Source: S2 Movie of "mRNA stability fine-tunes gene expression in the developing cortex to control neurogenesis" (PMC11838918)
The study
The authors measure RNA half-lives in cortical cells at several embryonic stages, and use conditional knockout mice (Emx1-Cre) lacking Cnot3, a component of the CCR4-NOT deadenylase complex, to test what RNA decay machinery does in cortical development.

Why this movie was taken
It is an example from a live imaging assay that follows single progenitors and the fate of their progeny. Cortices from E12.5 embryos were dissociated, plated on poly-D-lysine-coated glass and imaged in DIC (grey, no fluorescence) every 10 min for about 20 h. Cells were then fixed and immunostained for SOX2 (radial glial cells), TBR2 (intermediate progenitors) and TUJ1 (neurons). Single panel, clock in hr:min from 00:00; the end image, labelled 20:10 + IF, adds the stain in colour. The text does not say which colour is which marker, nor this culture's genotype (control, heterozygous or knockout). White arrows mark the cells followed. Scale bar probably 10 µm, as in the related figure.

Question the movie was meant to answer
What does the arrowed cell do over the recording, and what marker staining is seen in the followed cells at the end?

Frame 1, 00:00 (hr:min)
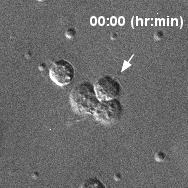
These are cells from the E12.5 mouse cortex, a stage when the tissue is mostly radial glia, with some intermediate progenitors and early neurons. In the intact cortex, radial glia (SOX2) divide next to the ventricle either to renew themselves or to produce intermediate progenitors (TBR2) or neurons (TUJ1). Their daughters must change which transcripts they carry, and RNA decay helps by clearing old messages; CCR4-NOT, which needs CNOT3, starts much of this by shortening poly(A) tails. Dissociation removes the ventricular surface and most neighbours, so the assay asks what one cell and its progeny do when followed for 20 h, then reads their identity by staining.

At the start, the arrowed cell is compact and rounded, with no visible process, and sits against two broader, lower-contrast cells that appear more flattened onto the poly-D-lysine. Fine extensions from the edge of this cluster suggest that at least one neighbour is adhering and probing the substrate. A separate round cell lies nearby. The arrowed cell shows no cleavage furrow, and its roundness need not mean mitosis, because freshly dissociated cells also round up. DIC shows shape but not identity, so its being a progenitor is still an assumption, and the genotype is unknown.

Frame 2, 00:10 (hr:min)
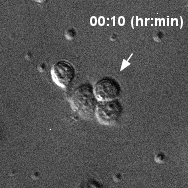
The neighbours are remodelling their edges within minutes while the arrowed cell stays whole. The broad cell beside it has lost the fine extensions it held out at 00:00, leaving only small specks near its margin, and its edge now reaches toward the separate round cell, where a faint bridge seems to join them. Probably actin-based protrusions are being retracted in one place and extended in another as the cell tests the substrate and finds contacts, since both happen within 10 min, far too fast for a change of identity. Which cell made the bridge is unclear.

The arrowed cell remains round, without furrow or process. A smooth oval contour inside it may be the nuclear envelope, which would favour interphase over mitosis, but a focus shift also sharpened it. The neighbour below, which I described as flattened, now has a rounder, crisper outline, so it may be less spread than it seemed.

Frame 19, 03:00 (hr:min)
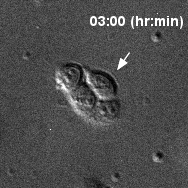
The four cells are pulling together into one compact cluster, and the arrowed cell is changing from a ball into an oval without dividing. The faint bridge to the separate round cell was a real contact: it thickened by 00:40, and by about 01:10 that cell was pressed against the broad neighbour. Contact then spread along their borders, probably through cadherin adhesion and actomyosin tension, since dissociated neural progenitors are known to re-adhere this way; adhesion to the substrate could contribute too.

The arrowed cell began to lengthen at about 01:10, and now tapers toward the newcomer and nearly touches it, while keeping its contacts with the other two. This looks like adhesion and polarisation rather than mitotic rounding, and with no furrow, interphase remains the better reading. The neighbour below has lost its crisp outline and appears to be flattening, as I first thought. None of these shapes reveals identity.

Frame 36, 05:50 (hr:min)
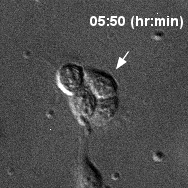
The arrowed cell stays in the group and does not divide, while a fifth cell makes contact with the cluster. Its border with the neighbour below remains tight, and it is still a broad oval with no furrow, consistent with continued interphase.

At 04:00 a short process appeared at the cluster's lower edge, was hard to see at 04:20, and by 04:50 a thin strand joined that edge to a cell body arriving from below. By 05:50 that cell is spindle-shaped and tapers into the strand, which ends in a thickened tip against the broad neighbour. This is probably a leading process probing and gripping the cluster while the body follows, as in migrating neural cells, but the broad neighbour could have sent part of it.

The earlier newcomer has rounded up with a sharp outline, and a faint fibre leads from its outer side. It could be preparing for mitosis or simply loosening its adhesion; with no furrow or visible chromosomes, I can't tell.

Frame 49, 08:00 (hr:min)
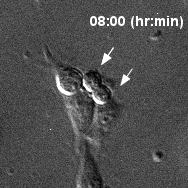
The arrowed cell has divided, so it was a cycling progenitor: neurons are postmitotic, though a radial glial cell and an intermediate progenitor both remain possible. It stayed a broad oval until about 07:00, became rounder by 07:30, probably as its cortex stiffened and substrate adhesion loosened for mitosis, was still one ball without a cleft at 07:50, and by 08:00 was two small round daughters pressed together. Furrowing therefore fell within about 10 min, the quick actomyosin-driven step after hours without visible division. The daughters look similar in size and lie roughly along the mother's earlier long axis, as expected if the spindle followed cell shape, but equal size does not mean equal fate.

The two neighbours below have flattened, while the spindle-shaped cell keeps its connection to the cluster. The newcomer remains round and undivided, and a thicker process now projects from its outer side. That may be its own, perhaps replacing the faint fibre, or may belong to a cell spread beneath it.

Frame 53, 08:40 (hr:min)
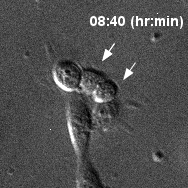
The two daughters are leaving mitosis: they relax, spread and re-adhere to each other while remaining separate cells. By 08:10 the deep cleft between them had largely filled into one smooth oval outline, but a border was visible again at 08:20 and is clear now, so there is no sign that the division failed. Cortical tension probably falls as mitotic kinases switch off, letting sister adhesion widen the contact. The outer daughter now looks rounder and thicker than its flatter sister, but this varied from frame to frame and says nothing about fate.

The newcomer has stayed round for almost three hours without dividing, long for a normal mitosis, and dark spots inside it could be nucleoli. Loosened adhesion now seems likelier than preparation for division.

The broad neighbour has narrowed and elongated toward the spindle-shaped cell, perhaps under tension through their contact. The other neighbour appears to send fine, changeable protrusions outward, probably probing the substrate.

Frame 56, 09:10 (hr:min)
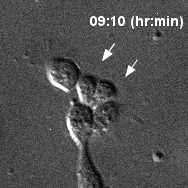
The cluster is reorganising: the sisters stay together while the newcomer begins to pull away. By 09:10 it has changed from a ball into an oval reaching outward, the side where its fine processes come and go. A gap has opened between it and the broad neighbour, and its contact with the inner daughter has narrowed to a small point. Probably traction on the substrate is outpulling cell-cell adhesion there. Its spreading without a furrow fits loosened adhesion better than mitosis.

The daughters now look much alike, both compact with a clear border between them, so the earlier thickness difference was transient. They have settled against the two neighbours, probably by spreading adhesion, and neither shows a process.

The broad neighbour is rounding up. It began to shorten and thicken at 08:50, and is now a compact teardrop with a sharper edge, a thin neck still joining it to the spindle-shaped cell. Rising cortical tension before mitosis would explain this, as would contraction without division; no furrow shows yet. A small knob left facing the gap may be the remnant of its lost contact. Active rounding is likelier than the passive stretching I suggested.

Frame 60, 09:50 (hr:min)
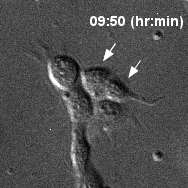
The broad neighbour has very probably divided. It finished rounding by 09:20, with a thick, sharp edge. By 09:30 two bodies lay in line in its place, and the waist between them is clear now, with the spindle-shaped cell still separate below. Its rounding was therefore probably preparation for mitosis. Its progeny elongated almost at once, and the upper one spread across the gap to the newcomer, so that separation was temporary; the small knob now lies where the two meet.

The arrowed daughters are becoming different in shape. The outer one was small and round until 09:30, flattened against its sister by 09:40, and now tapers into a long, thin process leading away from the cluster. Actin-driven protrusion, probably followed by microtubules, could extend it this quickly. The inner sister is broader and shows no process. Radial glia, intermediate progenitors and young neurons can all extend processes, so this asymmetry does not yet show different fates.

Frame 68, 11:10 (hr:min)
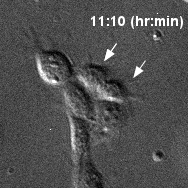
The outer arrowed daughter has withdrawn its process, so that extension was exploratory and not a stable neurite. It was gone by 10:00, and the cell has since become compact again, showing only short, faint extensions. Loss within 10 min fits collapse of actin-rich protrusion, perhaps before microtubules could stabilise it. The sisters stay adherent with a border between them and do not divide again, and the shape asymmetry I noted has largely disappeared, so it gives no sign of different fates.

The newcomer is edging outward, its fine leading processes changing repeatedly, while a narrow contact still tethers its rear to the cluster. The inner daughter now stretches toward this contact, probably by adhesion. The small knob moves with the newcomer, so it is probably attached there.

The broad neighbour's two progeny narrowed to a thin neck by 10:30, then broadened against each other with an oblique border, supporting division. The other neighbour spreads wider, fringed by probing protrusions.

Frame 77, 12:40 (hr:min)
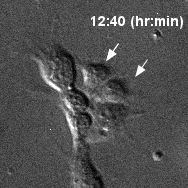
The newcomer reverses its departure and rejoins the cluster through the upper progeny of the broad neighbour. By 12:00 those two cells press along a broad border, while the inner arrowed daughter has lost its reach toward the newcomer, leaving a gap at 12:40. The newcomer then flattens and still sends changing processes outward, so cell-cell adhesion and traction on the substrate probably still compete, with the balance shifted back toward adhesion.

The arrowed sisters remain a pair without dividing again. They draw into one smooth oval around 11:40, when a round contour in the outer cell is probably its nucleus, then separate visibly and spread thinner, with a fine border between them. Neither keeps a long process, so their shapes still do not distinguish their fates.

The lower progeny of the broad neighbour, elongated at 11:10, shortens into a compact body beneath its sister, probably by actomyosin contraction. The other neighbour extends a fan of fine protrusions at 12:10 and soon withdraws most of them, as expected for exploratory filopodia.

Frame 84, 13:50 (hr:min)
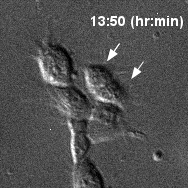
The arrowed sisters compact against each other without dividing again, while the cells beneath them change shape faster. By 13:20 the pair forms one smooth outline, at 13:30 the outer sister briefly stands out as a rounded body with a sharp border, and by 13:50 they share a tapered oval. Tight adhesion probably hides their boundary; the border's return at 13:30 argues against fusion up to then. Short, fine extensions appear on the outer sister's free side, but still reveal no fate.

The neighbour below draws its spread body into a rounder, sharper form by 13:40, then flattens within 10 min. A thin margin now leads to a thick-tipped process, probably its own exploratory protrusion, although the adjoining cell could contribute. This brief rounding, without a furrow, fits contraction and respreading better than division.

The broad neighbour's upper progeny spreads, while its lower sister, compact until 13:40, appears to lengthen toward the spindle-shaped cell, probably through traction. The newcomer stays attached and keeps probing outward.

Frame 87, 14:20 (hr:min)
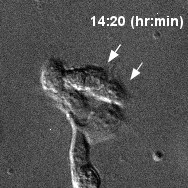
The newcomer is probably dividing beside the arrowed pair. It thickens by 14:00 and by 14:10 is a sharp-edged ball without its outward processes, as expected when cortical tension rises and substrate adhesion loosens for mitosis. By 14:20 the ball is gone: a lower lobe remains in its place, a deep notch sets it off, and a crisp-edged body on the other side of the notch lies along the inner arrowed sister, with a faint line that may separate the two. Cleavage within 10 min would explain this, with one daughter pushed against the sisters. Abrupt contraction and respreading, with the inner sister reaching into the space, remains possible, because the border between that body and the sister is indistinct.

The inner sister already touched the newcomer at its tip by 14:10. The outer sister stands out as a separate rounded body at 14:00 and 14:10, which further weakens fusion; neither sister divides.

The neighbour below loses its thick-tipped process within 10 min but keeps a thin spread margin, so that process was exploratory. The broad neighbour's lower progeny remains elongated between the cluster and the spindle-shaped cell, probably under traction from both ends.

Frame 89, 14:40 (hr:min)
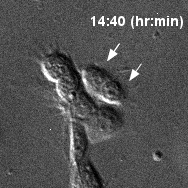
The newcomer's division is now well supported. At 14:30 a compact round body sits between what is left of the newcomer and the inner arrowed sister, clearly separate from that sister and from the broad neighbour's upper progeny below. By 14:40 the two bodies lie in line with a notch between them. Following the sharp-edged rounding at 14:10, this fits cleavage and then postmitotic respreading, although a hidden neighbour thickening into view remains possible. Fine protrusions already fan from the free end, probably as actin-based adhesion resumes.

The arrowed sisters now form a shorter, compact oval with a sharp edge facing these cells, suggesting reduced contact. A round contour enclosing a dark spot in the outer sister is probably its nucleus and nucleolus, consistent with interphase. Neither sister divides, and their shapes still reveal no fate.

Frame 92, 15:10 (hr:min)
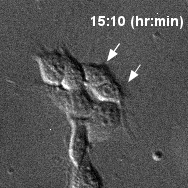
The newcomer's progeny are settling back onto the substrate as two cells, which strengthens the case for division. At 14:40 they lay in line; by 15:10 they are broader and more side by side, with a clear notch between them and fine protrusions along the free edge. The inner one presses against the arrowed pair from 14:50, so the contact I thought was reduced has reformed, probably through cadherin adhesion.

The arrowed sisters flatten into a more angular outline without dividing. The round contour with its dark spot persists in the outer sister, supporting interphase, and a faint border may separate the two. By 15:10 a long, thin process runs from the outer sister's tip past the neighbour below. It became visible within 10 min, as rapid actin-driven extension would allow, though the neighbour could own it. The outer sister's earlier process collapsed, so this one says nothing yet about neuronal fate.

The broad neighbour's upper progeny spreads into a thin sheet. Its lower sister shortens only briefly, at 15:00, as the spindle-shaped cell rounds against it, and is drawn out again by 15:10, probably because the two cells still pull on each other.

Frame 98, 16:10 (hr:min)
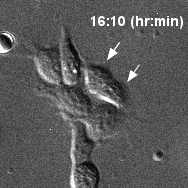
The newcomer's progeny are taking on different shapes, which further supports its division. The inner one draws out between 15:20 and 16:00 into a cone with a long outward taper, while the outer one stays broad, with its edge curving inward between them. Actin protrusion at the tip, with microtubules probably stabilising the shaft, could build this process, which has outlasted several earlier ones here. It resembles a leading process but doesn't identify a neuron.

The outer arrowed sister's long process is gone by 15:20, so if it belonged to that cell it was exploratory too; only short, changing extensions and a faint strand follow. The border between the sisters is distinct until 15:40, then blurs as they compact into one tapered oval, again probably by tight adhesion. Neither divides.

The spindle-shaped cell shortens into a rounder, sharper body by 16:10, probably through actomyosin contraction; early mitotic rounding is possible, but no furrow shows. The broad neighbour's lower progeny flattens above it.

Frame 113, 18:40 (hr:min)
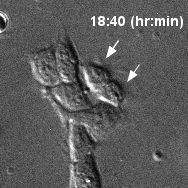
The arrowed sisters remain two adherent cells, and neither divides again. A notch and border part them at 17:00, they compact into one smooth oval by 17:50, and at 18:40 they bulge as two separate bodies. This repeated return of the border argues strongly against fusion; adhesion and cortical tension probably keep shifting. Their fine extensions stay short, so identity must wait for the stain.

The spindle-shaped cell probably enters mitosis, which I could only raise as possible at 16:10. It is a sharp-edged ball with a second lobe by 17:20, then flattens and elongates by 17:50, bordered by fine fibres. That suits cleavage and respreading, but part of it is out of view, so two daughters aren't established.

The newcomer's progeny grow more alike as the inner one's taper shortens and its body broadens, so that process was not a lasting neurite. The broad neighbour's upper progeny thickens from a sheet into a crisp-edged body against them, probably through contraction and tighter contacts, while the neighbour below spreads.

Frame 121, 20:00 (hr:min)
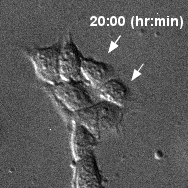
The arrowed sisters are loosening their hold on each other just before fixation. They still share one smooth oval at 19:20, but a notch opens by 19:50 and deepens by 20:00, leaving the outer sister a small, rounded body joined to its sister by a narrower contact. The inner sister stays pressed against the newcomer's inner progeny. Cortical tension probably now outweighs sister adhesion. The outer cell's rounding could precede mitosis, but no furrow shows. Twelve hours without a second division doesn't prove cell-cycle exit either, since a full cortical progenitor cycle near this age takes about 13 h (PMC2398773).

The newcomer's progeny stay side by side and draw their free edges into points, probably by traction on the substrate. The neighbour below fringes its margin with fine protrusions by 20:00.

The sharp border across the chain of cells below the cluster separates the broad neighbour's lower progeny from what became of the spindle-shaped cell. It was there before that cell rounded, so it says nothing about whether the spindle-shaped cell completed division. The lower progeny itself draws in from a triangle to a rounder body at 19:50, probably by contraction.

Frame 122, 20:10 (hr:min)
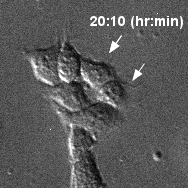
The arrowed sisters tighten their contact again in the last 10 min, so the loosening I described at 20:00 was another swing between adhesion and cortical tension, not a lasting separation. The notch between them has largely filled, and the outer sister has relaxed from a rounded body into a flatter one, while a curved border still marks two cells. That makes mitotic entry by the outer sister unlikely. A thin, wavy process now reaches outward from near their junction. Actin-driven extension could produce it this quickly, but either sister could own it, and earlier ones here collapsed, so it isn't evidence of a neurite.

The neighbour below withdraws most of its fringe and gathers into a thicker body beneath the outer sister, leaving a thin sheet toward the broad neighbour's lower progeny; contraction with partial respreading would explain this.

By shape, the followed progenitor ends as one adherent pair after a single division, with both identities still unknown.

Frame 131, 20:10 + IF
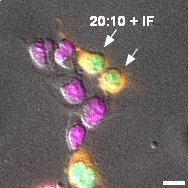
The stain indicates that the followed progenitor made two alike daughters, most probably newborn neurons. Both arrowed sisters carry a signal filling the cytoplasm, which by location is very likely TUJ1 (neuronal tubulin), plus a nuclear signal different from that in the surrounding nuclei. In the companion movie of a proliferative division, both daughters end with the neighbours' nuclear signal and almost no cytoplasmic one. That makes the neighbours' signal very likely SOX2, as in radial glia, and leaves TBR2 for the sisters, which young neurons are known to retain briefly. The marker key isn't given, so this remains inference.

A similar assay scores two TUJ1-positive daughters as a symmetric neurogenic division (PMC9239684), which also fits the missing second division. In mouse cortex, neurogenic intermediate progenitors divide almost always symmetrically and can start neuronal expression before mitosis (PMC2398773), so the mother was perhaps one, but a radial glial cell isn't excluded.

Fixation shifted the cells only slightly. Both progeny of the newcomer, both of the broad neighbour and the neighbour below appear SOX2-positive; paired or lobed nuclei with the sisters' markers lie where the spindle-shaped cell was. The cytoplasmic signal also runs from the inner sister along the newcomer's inner progeny past its free edge, so an extension there probably belongs to this sister. Shape predicted fate poorly. One clone of unknown genotype cannot show CNOT3's role.

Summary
Dissociated E12.5 cortical cells kept dividing and re-adhering without their ventricular niche. The arrowed cell began round (00:00), lengthened against its neighbours from about 01:10, rounded by 07:30 and divided between 07:50 and 08:00. Its daughters separated visibly by 08:40 and stayed together for 12 h without dividing again. Their border faded and returned repeatedly, probably as adhesion and cortical tension shifted, and the outer sister's clearest process (09:50) was gone by 10:00.

Around them, the broad neighbour (about 09:30) and the newcomer (14:20 to 14:30) very probably divided, and the spindle-shaped cell possibly did (about 17:20). Processes came and went within minutes to hours, as expected of exploratory, actin-driven protrusion. Fate change is slower: cells must make new transcripts and clear old ones, partly through CCR4-NOT. The movie shows behaviour but no RNA, so identity appears only in the final stain, where the sisters match each other and differ from most neighbours.

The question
The movie answers this partly. Its answer on behaviour is clear: the arrowed cell divides once between 07:50 and 08:00, and two daughters persist to 20:10 (08:40, 12:40 and the stained frame). In the stained frame both carry a cytoplasmic signal plus a nuclear signal distinct from that of the adjacent nuclei. Location makes the cytoplasmic one very likely TUJ1. The companion proliferative movie, whose daughters carry only the neighbours' nuclear signal, makes that one very likely SOX2 and so the sisters' TBR2. I therefore read a symmetric neurogenic division, since two TUJ1-positive daughters are scored that way in a similar assay (PMC9239684). Without a printed key that remains inference, and neither the mother's identity nor any effect of CNOT3 loss can be read from this clone.

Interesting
1. Fate seems to follow lineage more than contact. The sisters match each other and differ from cells they touched for hours, and the probable progeny of the newcomer and of the broad neighbour match within each pair. Commitment may precede division, as reported for intermediate progenitors (PMC2398773). Shape is a poor guide: in the companion movie, a SOX2-positive daughter keeps a long process for hours, while these TUJ1-positive sisters showed mostly brief ones. Confidence is low to moderate from so few clones; many tracked clones, plus pairs separated after division, would test it.

2. The cell or cells where the spindle-shaped cell lay carry the sisters' marker combination, with a stronger nuclear signal that may include some remaining SOX2. If born near 17:20, they are about 9 h younger than the sisters, so SOX2 and TBR2 may fade after birth. Confidence is low, because that division is uncertain, the display is near saturation, and the brightness could reflect nuclear thickness or overlap. Separate-channel SOX2 and TBR2 against time since division, with *Sox2* and *Tbr2* (*Eomes*) RNA half-lives in control and *Cnot3* mutant cells, would test it.

3. The newcomer's progeny show lobed or divided nuclear stain hours after their probable division. This could mean lobed nuclei, overlapping cells or abnormal mitosis. I'm fairly sure of the shape and unsure of its cause; confocal DNA and lamin staining, and live H2B imaging, would decide.

